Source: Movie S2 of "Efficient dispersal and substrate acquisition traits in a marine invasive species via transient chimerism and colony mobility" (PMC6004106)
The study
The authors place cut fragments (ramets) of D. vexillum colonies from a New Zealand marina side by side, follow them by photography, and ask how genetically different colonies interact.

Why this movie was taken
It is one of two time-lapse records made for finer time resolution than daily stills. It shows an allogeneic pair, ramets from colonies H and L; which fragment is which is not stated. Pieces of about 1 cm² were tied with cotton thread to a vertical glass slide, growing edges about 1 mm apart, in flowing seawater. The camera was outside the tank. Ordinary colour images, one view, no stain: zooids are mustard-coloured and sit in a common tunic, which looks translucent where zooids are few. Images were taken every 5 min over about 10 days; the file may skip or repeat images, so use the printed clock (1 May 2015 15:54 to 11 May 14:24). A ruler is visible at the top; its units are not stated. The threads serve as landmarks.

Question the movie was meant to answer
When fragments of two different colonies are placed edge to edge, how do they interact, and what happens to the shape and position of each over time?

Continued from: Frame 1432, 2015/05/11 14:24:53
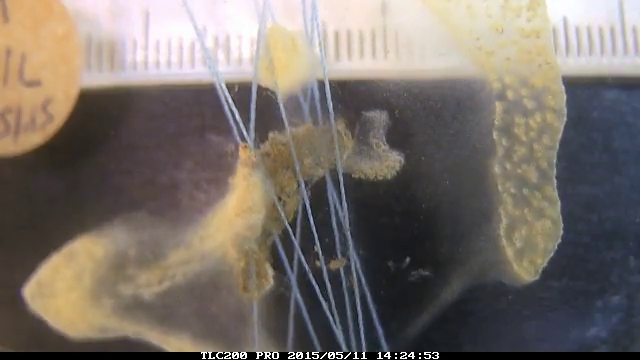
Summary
A *D. vexillum* colony behaves as one remodelling sheet: zooids sit in a living tunic that can heal, spread and contract. The cut ramets rounded off and met or overlapped by late 2 May. Lobes within each colony merged on 3-4 May, but the border between colonies never visibly fused; on 3 May a brief contraction opened it and it closed again. From 4 May the initially smaller, denser ramet thinned and spread away from its neighbour. By 5 May its facing margin was retreating, and by 7 May its last visible zooid bridge to thread-snagged tissue had faded. Those remains largely broke up on 8 May, probably decaying and washing away. The compact neighbour stayed mostly in place until 6-7 May, then spread the opposite way. By 9-11 May it was splitting into an advancing lobe, an upper knob and a browning core among the threads. In the first spreader, zooid clusters followed over 5-6 May moved outward with the tunic, so existing zooids were carried; some were lost behind. Budding was not resolved.

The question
Partly answered. The outcome is clear for this pair: the colonies touched or overlapped, did not visibly fuse, and moved apart, changing from compact pieces into elongated or fragmented ones. The 4 May 18:54 frame shows the unfused border, 6 May 17:24 one-sided withdrawal, 8 May 08:24 the cleared border with the neighbour beginning to spread outward, and 11 May 14:24 both zooid fields displaced. Neither colony overgrew its neighbour lastingly, and no clear necrotic rejection line formed at contact. The study's other filmed pair, also allogeneic, ends similarly: one colony leaves its threads and debris behind while the other breaks into knobs. In Venice, surviving self pairs of this species all fused, and some unfused pairs ended with one colony retreating (PMC6821838). The cause is not settled here. Mutual avoidance fits, but without a filmed self-paired control, escape from threads, wounds or decaying tissue cannot be excluded.

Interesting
1. Self lobes merged, one seam fading within roughly 5-10 hours of closing, while the allogeneic border persisted. This suggests discrimination at the tunic surface. Moderate confidence, since true contact is unproven, and most randomly paired New Zealand colonies fused in cut-surface assays (about 80%, PMC3269411). Test: section self and non-self borders hours after contact, alongside tied self pairs.

2. Both colonies left nearly zooid-free, translucent tunic as their zooid fields moved, and the compact one broke into groups. In the first spreader, transport of existing zooids is well supported, because clusters moved mostly one to three small ruler divisions overnight on 5-6 May; how the tunic carries them, and how many regress behind, is uncertain. Test: track individual zooids at high magnification with vital dye, and label cell death and proliferation.

3. The first spreader tightened five times near 11:54 and 23:54 on 9 May, 10:24 and 19:54 on 10 May and 04:54 on 11 May, losing its siphon-like dark centres and recovering within about an hour each time. Earlier, both colonies showed brief tightenings. The late series, unmatched in the neighbour, could be a spontaneous flushing or protective contraction of the colony. Very sure the contractions are real and reversible; the cause is unknown. Test: log flow, light and temperature, apply controlled stimuli, and image isolated colonies.

